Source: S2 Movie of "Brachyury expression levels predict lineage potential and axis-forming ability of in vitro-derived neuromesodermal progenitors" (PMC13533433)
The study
The authors made a mouse embryonic stem cell line (STR-KI) in which mCherry reports Sox2 and nuclear GFP reports Tbxt (Brachyury), and use it to study neuromesodermal progenitors, including in gastruloids, which are stem cell aggregates used as a model of body axis formation. They test what blocking WNT or NOTCH signalling does in gastruloids.

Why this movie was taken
It is the vehicle control (DMSO) for the inhibitor treatments (IWP-2 for WNT, LY411575 for NOTCH). About 330 STR-KI cells were aggregated, given a WNT activator (CHIR99021) from 48 to 72 h, and at 96 h after aggregation embedded in medium with 10% Matrigel plus DMSO. This is a single bright-field (transmitted light) panel of one gastruloid; no fluorescence is shown. Imaging was with a 20x objective, every hour for 24 h after embedding; the file has 24 frames. No clock or scale bar is printed; pixels were acquired at 0.89 µm, but the movie may have been rescaled.

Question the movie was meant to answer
How do the shape and length of an untreated control gastruloid change over about a day after embedding?

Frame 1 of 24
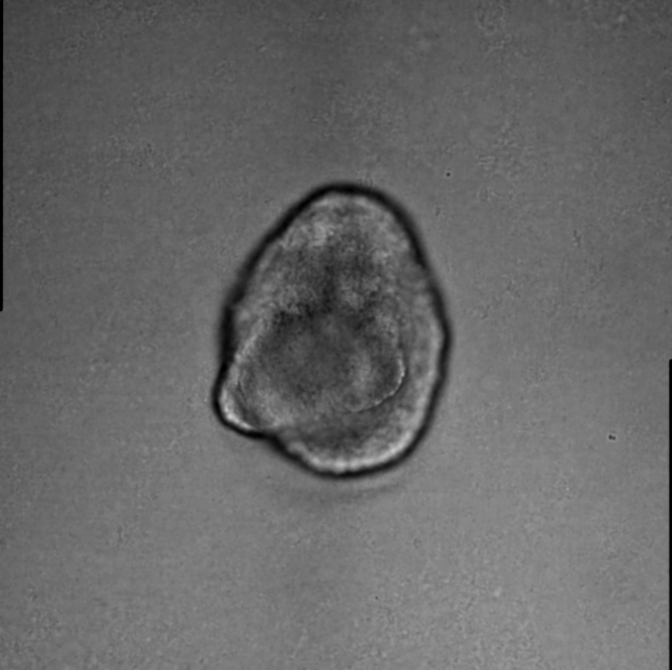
This gastruloid is a mouse embryonic stem cell aggregate that has broken its symmetry and begun to lay out a body axis, but has not yet lengthened much. In gastruloids generally, the CHIR pulse activates WNT/β-catenin signalling and raises Tbxt, which concentrates at one end that leads elongation (PMC5702072). That pole becomes a tailbud-like posterior, where cells co-expressing Sox2 and Tbxt, the neuromesodermal progenitors, can supply both spinal cord and paraxial mesoderm. The axis then extends through cell rearrangement, directed movement and proliferation, and dilute Matrigel supports more embryo-like tissue organisation. WNT and NOTCH signals are thought to help balance progenitor maintenance against differentiation. The study blocks each; this DMSO control shows what the gastruloid does with both intact.

At embedding, about 96 h, the body is egg-shaped, only about 1.3 times longer than wide, with a smooth, continuous margin that suggests cohesive, healthy tissue. A small lobe bulges from one flank near the broader end, and a fine curved boundary inside that end outlines a second rounded lobe facing the other way. This bright-field view cannot name the poles, but the companion reporter movie of the same gastruloid shows Sox2 and Tbxt together strongest just inside the flank lobe and in that second lobe, with less Tbxt toward the narrow end. So there are probably two posterior-like domains, and the narrow end is the more anterior-like. The dark centre mostly reflects thickness, not necessarily dying cells.

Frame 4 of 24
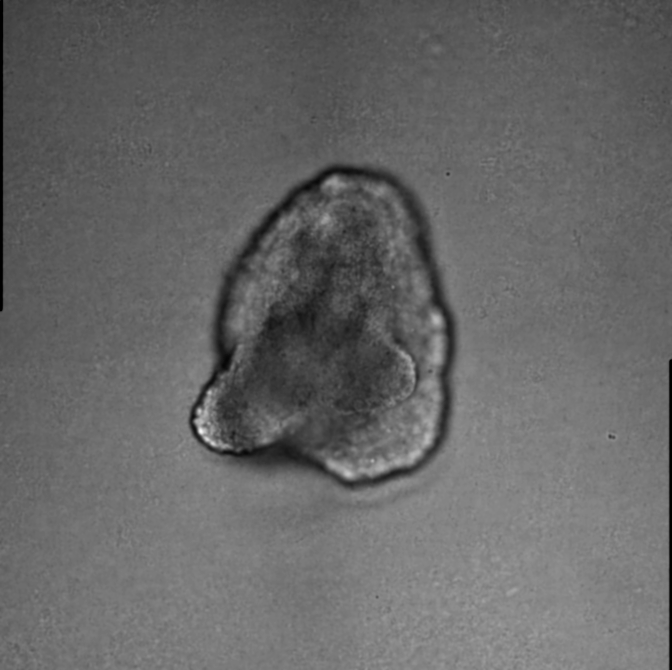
Over these three hours the gastruloid grows unevenly, pushing tissue out through the flank lobe as well as drawing out its long axis. The lobe advances steadily from a shallow bump to a rounded knob, and a notch deepens between it and the broad end. The main body lengthens by only about a tenth, which proliferation could largely explain; such local outgrowth more probably also needs cells moving or rearranging into the lobe, though single cells cannot be followed here.

The curved inner boundary bulges toward the opposite flank, and dense tissue now seems to run from it to the lobe. Both edges are crisp while the body's outline is blurred, so the boundary is the edge of a tissue mass at another depth from the pale outer body, continuous with the lobe. The companion reporter movie agrees: Sox2- and Tbxt-positive nuclei fill both the lobe and this rounded edge, whereas the pale broad end gives no detectable signal, being either reporter-negative or outside the imaged depth. The lobe is therefore a posterior-like outgrowth, with a second, shorter one opposite it.

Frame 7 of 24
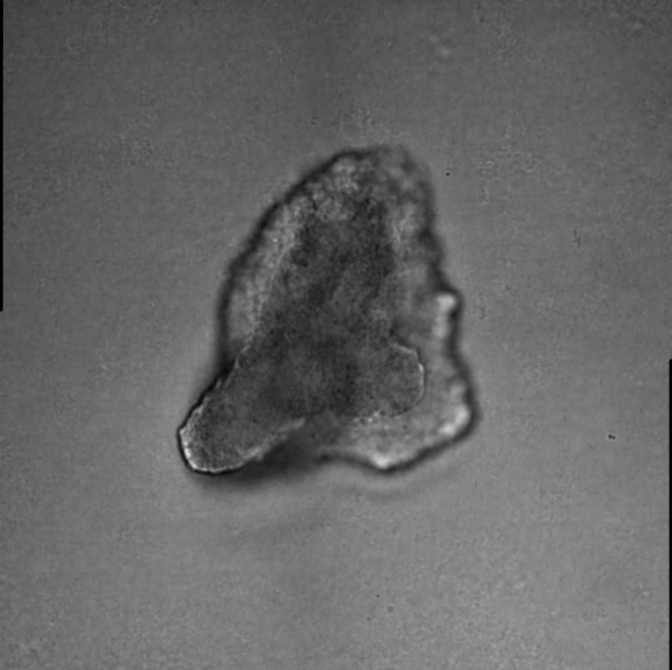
The gastruloid keeps extending its flank lobe, which has changed from a rounded knob into a blunt finger. It lengthens steadily while staying about as wide. The main body hardly gains length, because its broad end draws in slightly while the narrow end keeps moving outward. Growth without thickening fits cells intercalating or moving toward the tip better than proliferation alone, as in other gastruloids, where convergent extension was seen alongside proliferation spread through the tissue (PMC10866519). Part of the apparent gain could come from the lobe tilting into view.

The dense tissue now reads as one branched mass, running from the narrow end to the lobe and to the curved edge opposite. That edge advances only slightly, so of the two posterior-like lobes only the finger extends strongly. Sharp mass edges against paler, blurred tissue strengthen the overlapping-layers reading over a cavity wall.

The broad end spreads sideways into a corner, and its flank forms a small bump, so the once-smooth margin is becoming uneven, probably through local tissue rearrangement. In the companion reporter movie, Sox2 and Tbxt are now both stronger in the finger than in the opposite lobe, which supports the finger as the dominant posterior pole.

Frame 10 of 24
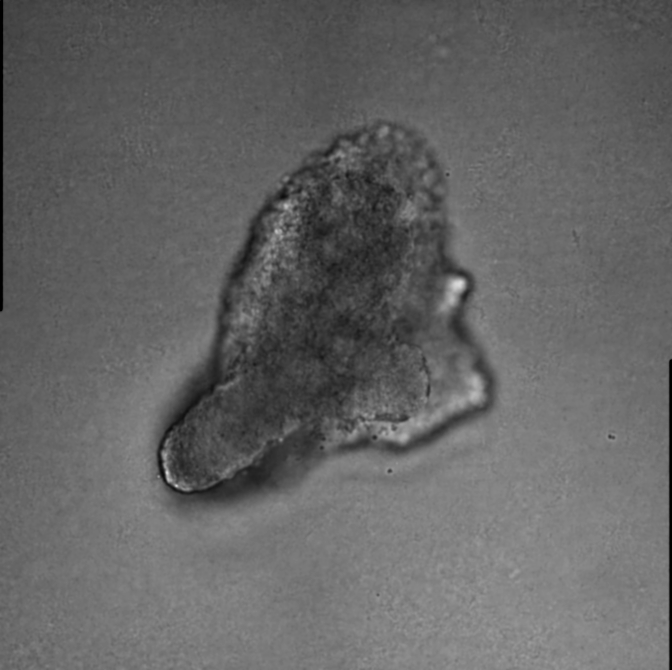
The gastruloid lengthens at two opposite ends, the finger and the narrow end of the body, which now advances faster than before. The span between them grows by roughly 15% in three hours, its fastest gain so far in absolute terms, and becomes the longest dimension. The finger advances steadily and keeps almost the same width, again suggesting that cells are rearranging or moving along it as well as dividing. At the narrow end the margin pushes outward and turns knobbly, with rounded, cell-sized bumps; surface cells there may be loosening, though a focus shift could also make them more visible.

The broad end does not elongate: its lower margin draws back toward the dense mass while its corner moves outward, and the flank bump pinches into a small knob. This looks like reshaping, perhaps with some tilting of the whole body. The dense mass's curved edge barely advances. A few small dark bodies appear beside it by the end, possibly shed cells or debris, too few to suggest widespread death. A finger-to-narrow-end axis now seems likely, and its polarity is supported by the companion reporter movie, where Tbxt is strong along the finger and weak at the narrow end.

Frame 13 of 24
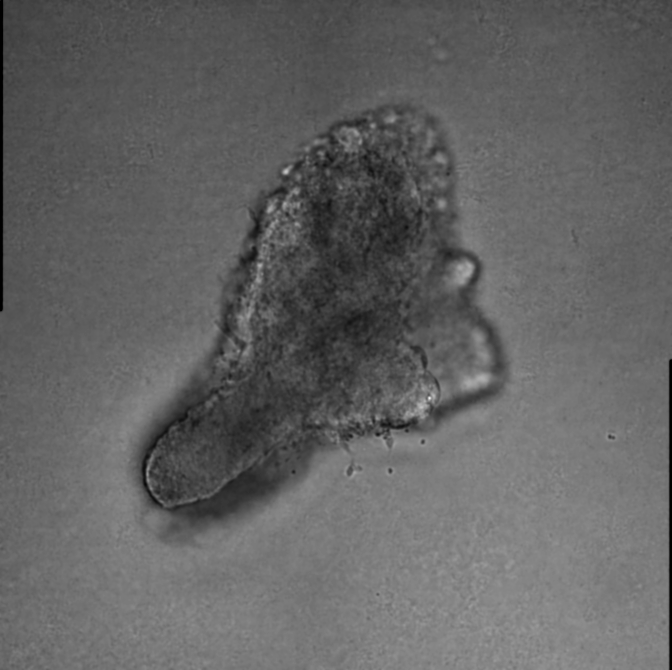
The gastruloid keeps extending along the finger-to-narrow-end axis, whose span grows by roughly another 10%, while cells begin to leave its flanks. The finger advances steadily without thickening and keeps a smooth, continuous tip, so its tissue stays cohesive. By contrast, a pointed process reaches out from the dense mass's lower edge in the first hour, and a free body lies beyond it in the next; thin projections also appear on the flank above the finger. By the end a few spindly bodies lie just off the lower edge. These are probably mesenchymal-like cells reaching or crawling into the dilute Matrigel; dying cells or debris would more likely be rounded, though some small dark bodies are.

The dense mass's curved edge becomes scalloped with rounded bulges and moves slightly outward, as the pale broad end's lower margin withdraws to meet it. Shifting past each other supports overlapping layers. The flank knob rounds and pinches further. A faint, blurred bulge also emerges under the finger, probably tissue growing out at another depth. In the companion reporter movie the smooth finger is rich in Sox2 and Tbxt, while the fraying flank above it has little Tbxt, so cohesion and fraying match different cell states.

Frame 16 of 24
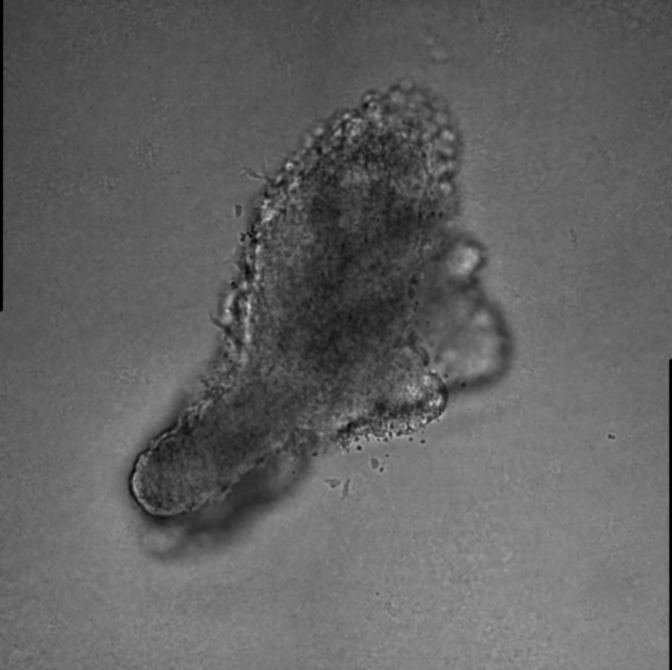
The gastruloid keeps lengthening along the finger-to-narrow-end axis, by roughly another 7%, while some flank cells separate completely from the tissue. Below the dense mass, a cell at the end of a thin strand first stretches away from the edge, then the strand is lost and the cell stays outside; a second detaches earlier. By the end, angular or spindly bodies lie free there, and another lies off the opposite flank. Their shapes and attachment history favour mesenchymal-like cells entering the Matrigel. In the companion reporter movie the free cells below the mass give no detectable Sox2 or Tbxt signal, so they are probably neither progenitors nor Sox2-positive neural cells, though their fate is unknown.

The dense mass's lower edge also becomes granular, with more small, round dark bodies, which suggests some local shedding or death alongside escape. At the narrow end, rounded bumps multiply and persist as the margin advances, making surface loosening likelier than focus alone. The finger's tip stays smooth, but its sides roughen toward the base, so cohesion is best kept at the tip. The blurred bulge beside the finger extends, so the visible outline may understate growth out of plane.

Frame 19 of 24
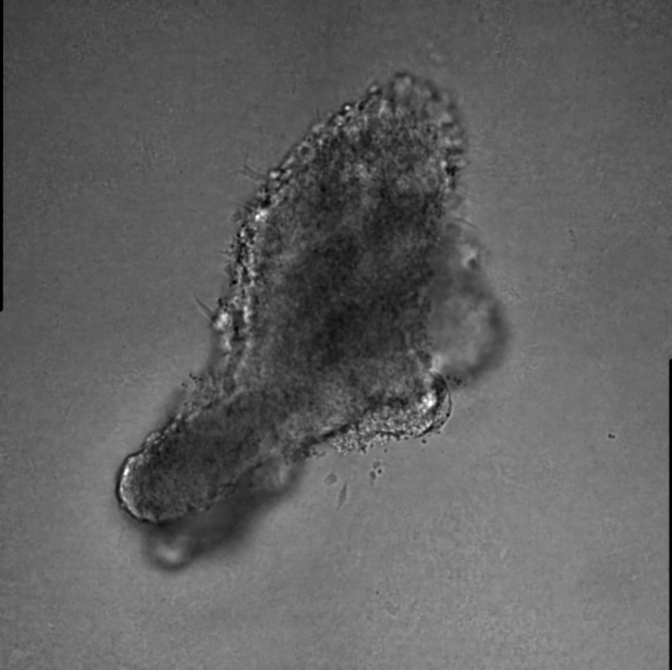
The gastruloid is still extending, but more slowly: the finger-to-narrow-end span gains only about 4% in three hours, continuing the decline in earlier gains. The finger advances modestly with its smooth tip and near-constant width intact, while the narrow end tapers. Slowing could mean that cell rearrangement is waning, or that growth is going elsewhere or out of plane. Loss of the progenitor zone is less likely, since Sox2 and Tbxt both stay strong at the finger tip in the companion reporter movie. The blurred bulge beside the finger pushes a little farther out as a rounded projection, probably a second outgrowth at another depth.

The dense mass's lower corner develops a thin, clear outer boundary around granular material. Sox2- and Tbxt-positive nuclei reach right up to that boundary in the companion movie, so it is probably the edge of a growing, cell-filled lobe, the second posterior-like one. The pale broad end retracts slightly and its knob fades into the flank, though defocus may contribute. Below, one free cell stays spindly while two others round up in turn. One is followed an hour later by two small bodies, probably a division; the other spreads again as a single cell. Rounding and recovery show that these cells are alive, but few travel far.

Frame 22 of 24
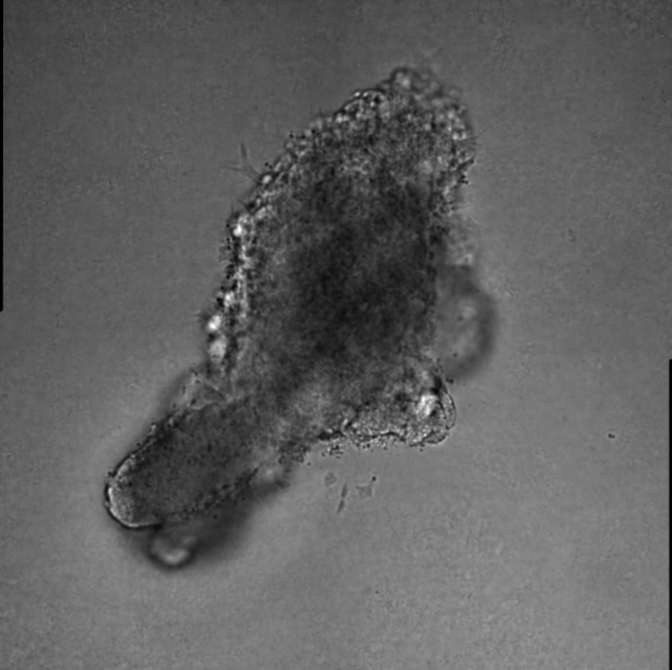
The gastruloid continues its slow extension, gaining about 3% along the finger-to-narrow-end axis, so elongation is levelling off at a low rate. Most of the gain comes from the finger, which keeps its smooth tip and nearly constant width, while the narrow end advances little and spreads at one shoulder. The second projection sharpens without reaching farther, so it may be tilting toward the focal plane; its recent growth does not readily explain the slowing. The pale broad end retracts further, consistent with tissue being drawn in or turning out of view.

On the finger-side flank, a branched cell now stands out from the margin, strengthening the case for mesenchymal-like cells entering the Matrigel. Below the mass, the free cell that had rounded and recovered stays broad and angular, and another free cell flattens into an angular, several-pointed shape, as cells gripping the matrix do. Their spindly neighbour now appears as two bodies end to end, possibly after division, though overlap could explain this. The clear-edged corner lobe persists around granular material and bulges a little farther.

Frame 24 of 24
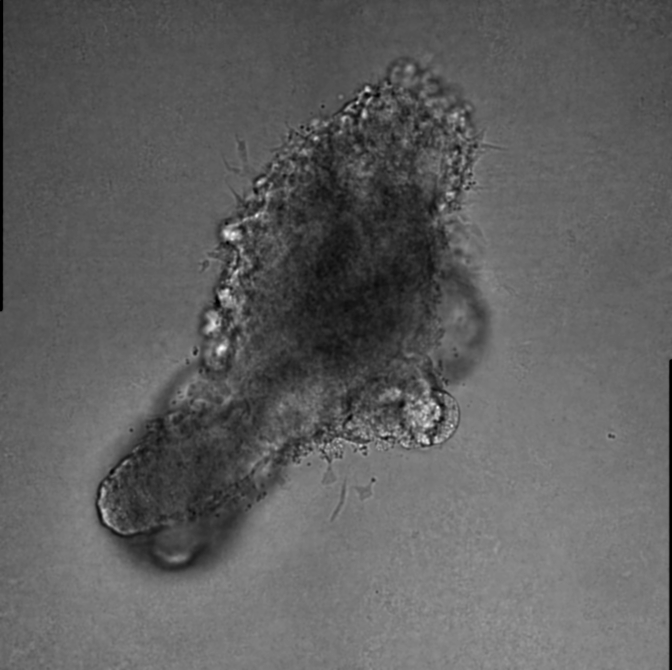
The gastruloid ends the movie still extending, gaining roughly 3% along the finger-to-narrow-end axis in two hours as both ends advance. The finger's tip stays smooth and cohesive, while the second projection gains no length and keeps its sharper rim, in keeping with tissue that has come closer to the focal plane.

Mesenchymal-like cells keep entering the Matrigel: the branched cell on the finger-side flank now lies mostly outside the margin, an angular body appears farther down, and fine projections emerge at the opposite shoulder. Below the dense mass, one free cell extends a strand back toward the tissue. The two end-to-end bodies first move apart, with a clear gap between them, then line up as one long, thin shape. That separation favours two cells, perhaps daughters of one division, now touching again.

The corner lobe swells into a clear-edged, rounded knob. It resembles a blister, but in the companion reporter movie Sox2- and Tbxt-positive nuclei fill it to the rim, so it is probably living tissue rather than trapped fluid. Over the day, this control changed from an egg into a body with a finger-like outgrowth. The same reporters mark the finger as the main posterior-like pole: Sox2 and Tbxt are strong together at its tip, and Tbxt outlasts Sox2 farther back, as if cells leaving the tip lose Sox2.

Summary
Gastruloids are stem cell aggregates that build a body-like axis. In other work, an early WNT pulse enhances Tbxt at one end (PMC5702072), where neuromesodermal progenitors help supply the extending axis, while cell rearrangement, directed movement and proliferation lengthen it. This control began at about 96 h (frame 1) as a smooth egg with a small flank lobe. By 6 h (frame 7) the lobe had become a blunt finger. The narrow end advanced too from the start, and by 9 h (frame 10) a finger-to-narrow-end axis was the longest dimension. Extension was fastest in the first 12 h, peaking at about 6 to 9 h, then slowed from about 15 h but never stopped through 23 h (frame 24).

From about 10 to 11 h (frames 11 and 12), the flanks frayed and released spindly, probably mesenchymal-like cells into the Matrigel, while the finger tip stayed smooth. A second projection showed faintly under the finger by 12 h (frame 13) and clearly by 18 h (frame 19), and the side branch ended as a clear-edged, rounded knob by 23 h. Bright field alone does not identify the poles. The companion reporter movie (S3), which overlays on this gastruloid frame for frame, shows Sox2 and Tbxt strong in the finger and, more weakly by the end, in the side branch. The finger is therefore the main posterior-like pole, and the side branch a second, minor one.

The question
The movie answers the question clearly for outline shape and partly for length. The gastruloid changed from an egg about 1.3 times longer than wide (frame 1) into an irregular, branched body with a dominant finger (frames 7, 13 and 24). Its longest dimension grew about 1.9-fold in projection: about 1.3-fold by frame 7, 1.6-fold by frame 13 and 1.8-fold by frame 19. Projected area roughly doubled, so growth accompanied the change in shape. If the file kept the 0.89 µm pixels, the length rose from about 260 to 490 µm, but no scale bar confirms this. Tilt and out-of-focus tissue make the true three-dimensional gain uncertain, and the long axis shifted onto the outgrowing lobe. One control gastruloid shows neither typical variation nor the effect of WNT or NOTCH inhibition.

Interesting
1. Spindly cells leave the flanks while the finger tip stays smooth (frames 11 to 24). Two free cells rounded up in turn (frames 17 and 18); one spread again, the other was probably dividing. The free cells below the mass show no detectable Sox2 or Tbxt in S3. In the inhibitor examples, too, fraying is heaviest away from the Tbxt-rich pole, so it is not peculiar to the control. This could reflect regional epithelial-to-mesenchymal transition, perhaps into mesoderm that has lost Tbxt. I am fairly sure of the escape, unsure of identity. Staining E-cadherin, fibronectin, Tbx6 and Meox1, with single-cell tracking, would test it.

2. The finger lengthens far more than it widens: in S3 its width changes by less than about a tenth between frames 10 and 24. Cell intercalation plus proliferation could explain this, as reported in other gastruloids (PMC10866519); I am moderately sure. In S3, Sox2 fades behind the tip while Tbxt persists, which could mean that progenitors leaving the tip turn toward mesoderm, or that the two reporters decay at different rates. Mosaic nuclear labelling, light-sheet tracking and short-term division block would test the mechanics.

3. A second projection lies beside the finger (frames 19 and 24), and the side branch swells into a blister-like knob (frame 24). In S3 the knob is filled to its rim with Sox2- and Tbxt-positive nuclei, so a competing posterior pole fits better than a fluid blister. The second projection gives no signal in S3, so it is either reporter-negative or outside the imaged depth; it could be another axis or folded tissue. Three-dimensional imaging of Sox2 and Tbxt, with E-cadherin staining, would decide.

